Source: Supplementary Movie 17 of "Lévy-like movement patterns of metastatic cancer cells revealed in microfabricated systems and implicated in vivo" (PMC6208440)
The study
The authors film human and mouse cancer cells of differing metastatic potential migrating on narrow, laminin-coated adhesive lines, where motion is essentially one-dimensional. They analyse the statistics of the tracks, and test what inhibiting or knocking down actin regulators does to the movement.

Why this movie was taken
It belongs to a set used to look at how front and rear protrusions and retractions behave in cells given inhibitors. The cells are MDA-MB-231, a highly invasive human breast cancer line, treated with CK666, a small-molecule inhibitor of Arp2/3, which polymerises actin into branched networks at the cell front. The treatment is taken from the text citing this movie, as the file's own caption is only its number. The dose in the main analysis was 40 µM; the dose here is not confirmed. Single greyscale panel, apparently transmitted light with no fluorescent marker; lines in the study are 20 µm wide. The printed clock runs from 0:00:00 to 17:30:00 over 211 frames, so about 5 min per frame. Scale bar 50 µm.

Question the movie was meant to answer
How do the cell's shape, its two ends and its position along the line behave over time under Arp2/3 inhibition?

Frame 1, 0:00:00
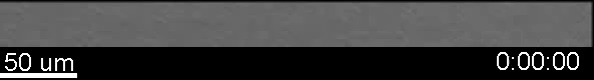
The system is a single MDA-MB-231 breast cancer cell, highly invasive, migrating on a laminin stripe about 20 µm wide that integrins can grip and that limits it to two directions. Such a cell normally moves by pushing out one end, where Arp2/3 builds branched actin behind the membrane into a broad lamellipodium, while new adhesions hold the gain and actomyosin contraction pulls the nucleus and rear along. Direction lasts only as long as one end keeps winning over the other. CK666 holds Arp2/3 in its inactive state, so new branches should be scarce; formin- or Ena/VASP-elongated linear filaments and myosin II contraction should remain available. The test is whether the two ends can still extend and retract in coordination, and whether the cell still travels.

At time zero no cell can be made out on this roughly 380 µm stretch of line: the strip is nearly uniform, with no phase-bright body, nucleus or spread edge, and the close-up adds only faint texture of the sort compression produces. Most likely the cell has yet to enter this stretch, although one spread very thin could escape this low contrast. Shape, polarity and the drug's effect therefore cannot be judged yet.

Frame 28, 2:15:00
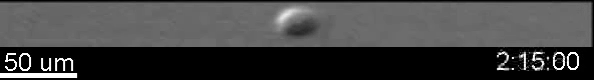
The cell crawls onto this stretch from one end, stalls, makes a long directed run and then reverses twice, so Arp2/3 inhibition has not abolished motility, though its polarity is unstable here. Its edge enters by about 0:05, and by 0:20 a thin sheet, fanned across about the stripe's width, leads the thicker body. This first front is lost: by 0:35 the sheet has withdrawn and the body has slipped several micrometres back. A sheet restarts on the same side by 0:40, and the body then covers about 180 µm in an hour, roughly 3 µm/min, which needs forward adhesion coupled to rear release. That broad front suggests residual branched actin, or linear filaments substituting for it; the dose is unconfirmed.

By 1:30 the front has thinned to two points at the stripe's edges, probably still adherent, since the body moves up to their position by 1:35. By 1:40 the cell is a spindle with a faint sheet beyond its former rear, and by 1:50 the body has gone back about 40 µm, at up to 5 µm/min: the opposite end now leads. It turns again at 1:55, regains about 45 µm by 2:10, and by 2:15 has slipped back slightly and is compact, with no clear protrusion, probably contracted or weakly attached. One cell without an untreated control cannot attribute these reversals to CK666.

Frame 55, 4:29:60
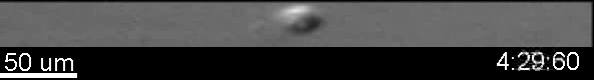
The cell re-spreads and then shuttles back and forth within about 45 µm, reversing about nine times, so it stays motile but makes almost no net progress. The compact 2:15 cell, about 30 µm long, lengthens to about 45 µm by 3:00, with both ends tapered. Its recovery as a single spread cell shows that the rounding was temporary, not death or a completed division. Between 3:00 and 3:20 one end gains about 15 µm and the opposite end withdraws nearly as far, so front and rear are still coupled.

By 3:40 the roles have swapped: the former front has retracted about 20 µm while the other end has extended as far. Smaller swings follow until 4:20, when a faint edge lies nearly 20 µm beyond one end; the body then follows it about 17 µm in five minutes, over 3 µm/min, against an average nearer 1 µm/min. By 4:30 that front is gone, the cell is short again and has recoiled about 12 µm, with a faint new edge on the other side, close to where it began.

Probably neither end keeps a protrusion anchored long enough to stay the front, so actomyosin contraction pulls it back. Reduced Arp2/3 branching could cause this, but such switching may also occur without the drug.

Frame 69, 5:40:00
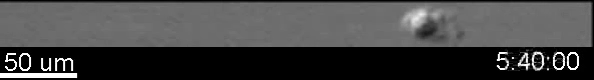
The cell continues its contest between ends, then makes a fast directed run, so Arp2/3 inhibition has not removed its capacity to polarise. It drifts about 10 µm further by 4:35 before the opposite end spreads a sheet and carries the body nearly 40 µm by 5:10, with a brief halt near 4:55 when both ends are spread. At 5:05 the cell is about 45 µm long with a faint edge well ahead.

By 5:10 that front has collapsed and the body is compact, a thin sheet already lying on its former rear side. By 5:20 the body has gone back about 20 µm behind this sheet, but a faint edge has appeared again on the other side, and the cell turns once more. It then runs about 70 µm in 20 minutes behind a renewed sheet, its rear steep and rounded, which suggests clean release. The body accelerates from about 2 to nearly 5 µm/min, matching its fastest earlier steps, probably because little adhesion resists contraction.

At 5:40 the surface is lumpy, especially ahead of the body. A crumpling, retracting front could explain this, as could pressure-driven blebs, which need no Arp2/3.

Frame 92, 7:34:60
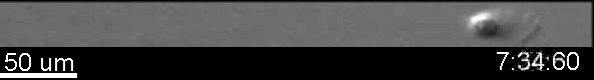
The cell keeps its capacity for fast runs but cannot hold one direction: it makes four large reversals in under two hours, ending about 40 µm from its 5:40 position. Its surface is smooth again by 5:45, so the lumps of 5:40 were more probably a crumpling front than lasting blebs. By 6:00 it has run back roughly 50 µm behind a thin sheet as wide as the stripe. By 6:20 a similar sheet leads from the opposite end, and by 6:40 the direction has flipped again.

At 6:40 the leading sheet is uneven, clearest as arms along the stripe's edges, much as at 1:30. By 6:45 a pale sheet reaches further ahead again, and by 6:50 the body has moved up about 25 µm. It is compact at 6:55, then hesitates: after about 10 µm the other way it stalls from 7:00 to 7:10, when both sides carry a thin sheet. Probably contraction pulls the body up to the last adhesions, erasing polarity, so either end can restart.

The last run covers about 80 µm in 25 minutes, with a thin, ridged front about 20 µm ahead of the body. Broad sheets at both ends in turn suggest incomplete Arp2/3 block or compensation by linear filaments.

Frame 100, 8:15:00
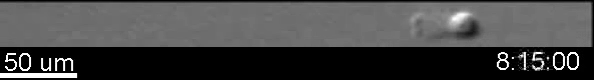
The cell's polarity now flips faster than during its preceding runs, with at least three reversals in 40 minutes and only about 15 µm of net displacement, but each new front still pulls the body along. The thin front of the last run carries the body about 7 µm further by 7:40. By 7:50 that front has withdrawn and the cell is stretched about 45 µm, with a faint sheet leading from the opposite end.

This sheet is lost by 7:55, and by 8:00 the body has been carried about 18 µm back, rounded and without a clear protrusion. Contraction probably pulled it towards its remaining attachments after the opposite end let go. Rounding is again brief: by 8:10 a new sheet forms on the side just abandoned, and by 8:15 its ridged edge is about 25 µm ahead of a compact, steep-backed body moving at over 2 µm/min.

Extension therefore seems less limiting than keeping a front anchored. Incomplete Arp2/3 block or linear filaments could supply the sheets; without a control, the flipping cannot be assigned to CK666.

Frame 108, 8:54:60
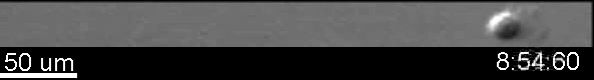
The cell abandons the front it had at 8:15 and reverses three times, finishing about 30 µm away on the opposite side. By 8:20 it has flattened into a spindle about 40–45 µm long, with a faint edge beyond its former rear, so both ends are briefly extended before the new one wins. By 8:30 that end has drawn the body about 25 µm at roughly 2.5 µm/min behind a thin sheet.

The body gains about 8 µm more by 8:35, but by 8:40 the sheet is gone and the rounded cell has recoiled about 11 µm, with only a pale fringe on the side it moves toward; contraction toward attachments there probably helps. By 8:45 that fringe has become a thin curved front, and the body has followed it another 13 µm, so the recoil turns into crawling. This front too is lost by 8:50, and by 8:55 a sheet has regrown on the side abandoned at 8:40, with the body following at about 3 µm/min.

The same end therefore recovers within about 15 minutes, even after the opposite end has led in between, probably because its protrusive machinery outlasts its anchorage. Whether CK666 weakens that anchorage remains untested here.

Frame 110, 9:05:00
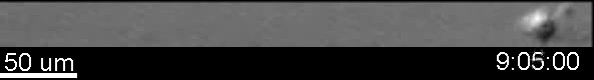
The cell continues the run begun at 8:55, its body moving about 20 µm in 10 minutes at roughly 2 µm/min, so the regrown front can bear traction under CK666. The advance comes in two steps. By 9:00 the thick body has lengthened from about 24 to 32 µm as its leading side flows forward behind the faint sheet. By 9:05 the rear has caught up and the body is compact again, consistent with actomyosin contraction and rear release following front attachment.

The front is narrowing as this happens: at 9:05 its clearest part is a thin arm along one stripe edge, ending in a small thickening about 20 µm ahead of the body. Similar edge-bound remnants at 1:30 and 6:40 preceded reversals, so the sheet is probably withdrawing around a last adhesion, though a linear-filament protrusion is possible. The rear now tapers into a faint skirt, either a trailing tail or early spreading there; no reversal has occurred yet.

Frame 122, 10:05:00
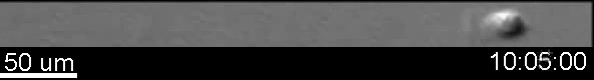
The cell keeps oscillating, with at least four reversals in an hour and only about 20 µm of net displacement, and its ends still take turns as the front under CK666. By 9:15 the arm at the old front is gone and the former rear has a thin curved edge some 50 µm from the opposite end, so the skirt at 9:05 was probably early spreading, not a tail. That end then draws the body about 25 µm by 9:25.

By 9:35 the cell has lost this gain and is round, about 23 µm across, with no clear protrusion. It re-spreads as one cell by 9:45, too soon for a typical division, so detachment and contraction are likelier. A faint edge forms again on the same side but is gone by 9:55, with the body about 10 µm back the other way.

That side sends out a third sheet by 10:05, and the body has followed at nearly 3 µm/min. Protrusion thus restarts readily, while anchorage probably fails repeatedly.

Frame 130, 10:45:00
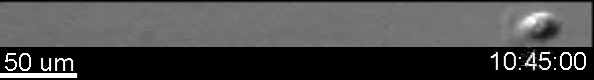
The cell keeps alternating fronts under CK666, reversing four times in 40 minutes and ending about 20 µm from its 10:05 position, back toward its former rear side. At 10:10 the body has stalled and the leading sheet has thickened. By 10:20 that end has withdrawn about 30 µm and the body has recoiled some 20 µm, its surface heaped into ridges with no clear protrusion.

Five minutes later the same side has spread a sheet about 25 µm ahead of the body. So rapid a recovery suggests the ridges were crumpled, retracting front, as probably at 5:40, though transient blebs are not excluded.

That sheet also fails: by 10:30 it has shrunk to a taper and a faint edge leads opposite, drawing the body about 20 µm by 10:40, when the new front passes out of view. By 10:45 the body has snapped back the same distance, roughly 4 µm/min, behind a regrown sheet. Contraction toward persisting attachments probably contributes, since only a faint fringe lay on that side beforehand.

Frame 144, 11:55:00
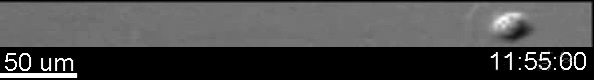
The cell drops the front it had at 10:45, travels to the limit of view, swings back and forth there, then runs off behind a regrown front on the original side. By 10:55 the 10:45 sheet is gone, and by 11:05 the body has moved about 25 µm the other way, its leading end passing out of view. A faint edge lies behind it by 11:10, and by 11:15 the body has recoiled nearly 20 µm toward that side.

From 11:20 to 11:45 the body gains almost nothing overall but still shifts: it tapers at both ends, moves about 10 µm toward the original side by 11:35, then at least 15 µm back by 11:45, stretching to about 40 µm or more with one end out of view. Both ends are probably partly anchored and pull against each other without either winning. By 11:50 a pale sheet has spread on the original side; by 11:55 the cell is compact again, has moved about 35 µm at over 3 µm/min, and has a thin curved edge about 15 µm ahead. Release of the stretched end probably let contraction add to the new front's pull. The cell thus still makes a broad front after nearly 12 hours, though drug activity by now is unverified.

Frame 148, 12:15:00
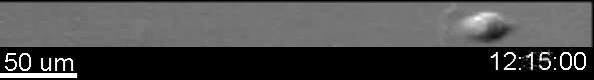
The cell loses its front and tries out the opposite end, then restores the original front and resumes its run, so this is an aborted reversal. By 12:00 the curved edge of 11:55 has collapsed into a lumpy, tapering arm and the whole surface is rough. It is smooth again five minutes later, which again favours crumpling, retracting membrane over lasting blebbing.

By 12:05 the cell is a spindle about 42 µm long, with a faint edge roughly 15 µm beyond its former rear. That edge fades by 12:10 after the body has shifted only about 3 µm toward it, while a faint sheet returns on the original side. By 12:15 this sheet leads by about 10 µm and the body has moved some 15 µm in five minutes, with a tapered rear.

The new end probably lost its grip before contraction could draw the body over. A front's collapse under CK666 therefore need not reverse the cell, as in the early stall at 0:35; direction depends on which end next holds traction.

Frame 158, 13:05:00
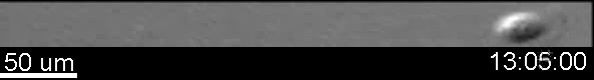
The cell abandons the run it had resumed at 12:15 and reverses about five times in 50 minutes, one of its most unstable stretches so far, with only about 20 µm of net displacement toward its former rear side. By 12:25 the 12:15 sheet is gone, the body has moved about 16 µm back, and a faint edge leads it by roughly 12 µm. That front fails in turn, and by 12:35 the body has swung about 17 µm the other way behind a thin sheet.

By 12:40 it has turned yet again, with a fringe ahead that is a distinct curved edge by 12:45, after another 18 µm. By 12:55 the body has gone back about 12 µm behind the opposite sheet. At 13:00 a sheet with an arm along one stripe edge has already spread on the other side, though the body has shifted only about 3 µm; it then moves about 13 µm that way by 13:05, with a new faint edge ahead. Protrusion before most of this movement suggests new traction helps set direction, not recoil alone.

The body stays compact, about 30–36 µm long, so neither end probably holds firmly enough to stretch it.

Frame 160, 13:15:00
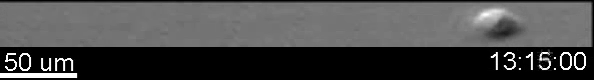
The cell reverses again, and most of the body's movement comes after the new front has spread, which supports traction, not recoil alone, setting direction. By 13:10 the faint edge of 13:05 is gone and that end of the body has drawn in about 8 µm, while a thin sheet already reaches some 18 µm beyond the opposite end. The body is then compact, about 24 µm long, and its centre has shifted only about 4 µm.

By 13:15 the body has moved about 12 µm more, over 2 µm/min, and lengthened to roughly 32 µm: its leading side has flowed forward into the region the sheet covered, and its rear has followed about half as far. Actomyosin contraction and rear release probably follow attachment of the sheet. Only a faint fringe now lies ahead, so whether this front will persist is unclear. Five-minute sampling cannot show whether the old front's loss triggered the new sheet or the reverse.

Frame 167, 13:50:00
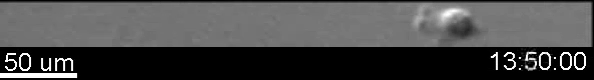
The cell keeps the front that was uncertain at 13:15, and its body travels about 30 µm in half an hour without a clear reversal, so one end can stay dominant for a while under CK666. It first spreads more than it moves: by 13:25 a faint sheet edge lies roughly 18 µm ahead of the thick body, which has shifted only a few micrometres, and the whole cell spans about 54 µm.

By 13:30 the rear has withdrawn about 12–15 µm and the body has moved 11 µm, probably because rear adhesions released and let contraction pull toward the anchored front. The cycle then repeats: the cell re-spreads to about 43 µm by 13:35 with almost no movement, and by 13:45 it has shortened and advanced about 17 µm, with another faint edge about 14 µm ahead.

By 13:50 this front has crumpled into a ridged lump, although blebbing is not excluded. The body's leading side has drawn back about 8 µm while its rear holds, so the cell is rounding more than recoiling. No opposite front is visible yet.

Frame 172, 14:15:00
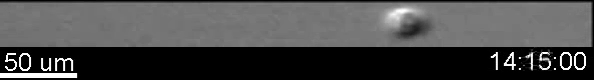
The cell rescues the front that had crumpled at 13:50, survives a brief challenge from its opposite end and finishes about 33 µm further along in the same direction. By 13:55 the rounded body has moved about 14 µm into the place the ridged lump occupied, so the lump probably still held adhesions and contraction pulled the body up to it.

By 14:00 the body has slipped back about 7 µm, with a faint edge just beyond its former rear. That edge is gone by 14:05, when the body has stretched to about 40 µm with its leading side tapering forward again. As at 12:15, the new end probably lost its grip before it could carry the body.

The rear then releases: the body advances about 14 µm by 14:10 behind a thin curved edge, and another 9 µm by 14:15. Its leading side now reaches where that edge lay, with no sheet beyond, so this front again appears used up rather than renewed.

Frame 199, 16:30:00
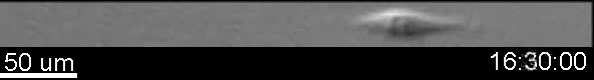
The cell settles into a slower, stretched state: it lengthens from about 32 to over 70 µm in just over two hours, while its body ends only about 3 µm from its 14:15 position. To 15:20 it keeps its former direction at roughly 0.3 µm/min net, tapering at both ends; until 14:50 this progress is interrupted by short back-and-forth steps of about 6–9 µm, the last trace of the earlier switching. The front that seemed used up at 14:15 was therefore renewed on the same side, at least slowly.

By 15:45 the former rear has extended about 20 µm and drawn the body back some 11 µm, while the old front has given up only about 5 µm. The body then nearly stalls, and by 16:30 the former rear is a long, narrow arm with a faint edge about 10 µm beyond.

Probably both ends now hold adhesions, so contraction stretches the cell rather than moving it. In fibroblasts lacking the WAVE complex, which activates Arp2/3, some cells become elongated and move with a single thin pseudopod (PMC7407199), but stronger adhesion or changed contractility could also explain the spindle here.

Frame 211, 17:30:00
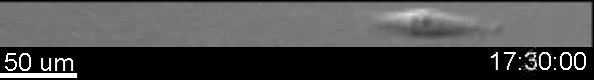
The cell changes from near-stalled tension to slow, directed crawling, led by the end that had grown the long arm by 16:30. Its nuclear region advances about 15 µm in an hour, roughly 0.3 µm/min and about a tenth of its fast runs, with no backward step larger than about 2 µm. Both ends shift by similar amounts and the cell stays about 70 µm long or more, so slow rear release now keeps pace with front extension.

By 17:20 the front has given back several micrometres and the nucleus pauses while the rear still draws in. By 17:30 the same end has extended a thin arm with a small thickening at its tip, so this front is renewed rather than replaced. Linear-filament protrusion could build such an arm, but it may be the remnant of a withdrawn sheet.

Stronger adhesion at both ends probably trades speed for persistence. After 17.5 hours the treated cell still polarises and moves; without a control, neither its earlier switching nor this spindle state can be credited to CK666.

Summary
One MDA-MB-231 cell crawls along a laminin stripe by extending one end, gripping, and probably using actomyosin contraction to bring up body and rear. The stretch is empty at 0:00; the cell's edge enters within about 5–10 minutes. Under CK666 it still spreads thin fronts, some as wide as the stripe, and its body moves at up to about 5 µm/min, so motility is not abolished. Its polarity is unstable: from 1:40 to 13:05 the body turns round about 40 times, counting swings over 6 µm. Fronts thin, crumple or withdraw, and the body often rounds briefly before one end restarts. Some collapses do not reverse it (0:35, 12:00, 13:50). Longer runs occur, notably about 180 µm from 0:40 to 1:40, about 90 µm from 7:10 to 7:45, and about 60 µm from 13:15 to 14:15. The cell then lengthens from about 32 to over 70 µm by 16:30, nearly stalls, and crawls slowly in one direction to 17:30. Protrusion thus restarts readily; anchorage is probably what fails, until both ends hold.

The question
The movie answers the descriptive question clearly, but its link to Arp2/3 inhibition only partly. Shape alternates between compact and briefly stretched, then becomes a long spindle. The ends usually take turns: a sheet leads one way at 7:35, the opposite way at 10:45, and the two ends keep exchanging the lead until 13:15. Position shuttles by tens of micrometres within a stretch of about 200 µm, then changes slowly; 17:30 shows the spindle with a thin leading arm. Front extension and rear withdrawal remain coupled during runs. The switching fits the study's description of treated cells as compact, with short protrusions that often change direction. An untreated cell in Supplementary Movie 1 kept one direction for 13 hours without a swing over 6 µm. In other cells, reducing Arp2/3 also impairs directional persistence (PMC4072770, PMC7882613). But a treated cell in Supplementary Movie 9 stays elongated and almost in place for 16 hours, so treated cells vary. With one cell, no matched control in this film, an unconfirmed dose and no actin or adhesion marker, neither the switching nor the spindle can be credited firmly to CK666.

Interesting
1. The cell often regrows a front within 5–15 minutes on the side that just failed (8:40–8:55, 10:20–10:25). Local protrusive machinery may outlast its adhesions. In MCF10A cells, Arp2/3 inhibition leaves edge protrusion rates similar but cuts new adhesions at the leading edge about eightfold (PMC4072770), which fits. The regrowth is clear, the cause here a guess. Imaging labelled actin and paxillin together would show which disappears first.

2. The cell switches after 14:15 from compact, fast shuttling to a slow, persistent spindle. Stronger adhesion, altered contractility, drug loss or a slow drug response could explain it. The switch is clear, but seen in one cell. Traction-force imaging, drug renewal and washout, with untreated cells filmed equally long, would separate these.

3. The failing front sometimes shrinks to points or an arm near the stripe's edges (1:30, 9:05; less completely at 6:40), toward which the body may still move. Adhesions there may last longest. I am moderately sure of the pattern, less of the cause. Paxillin imaging on stripes of different widths, with local cutting of these remnants, would test it.

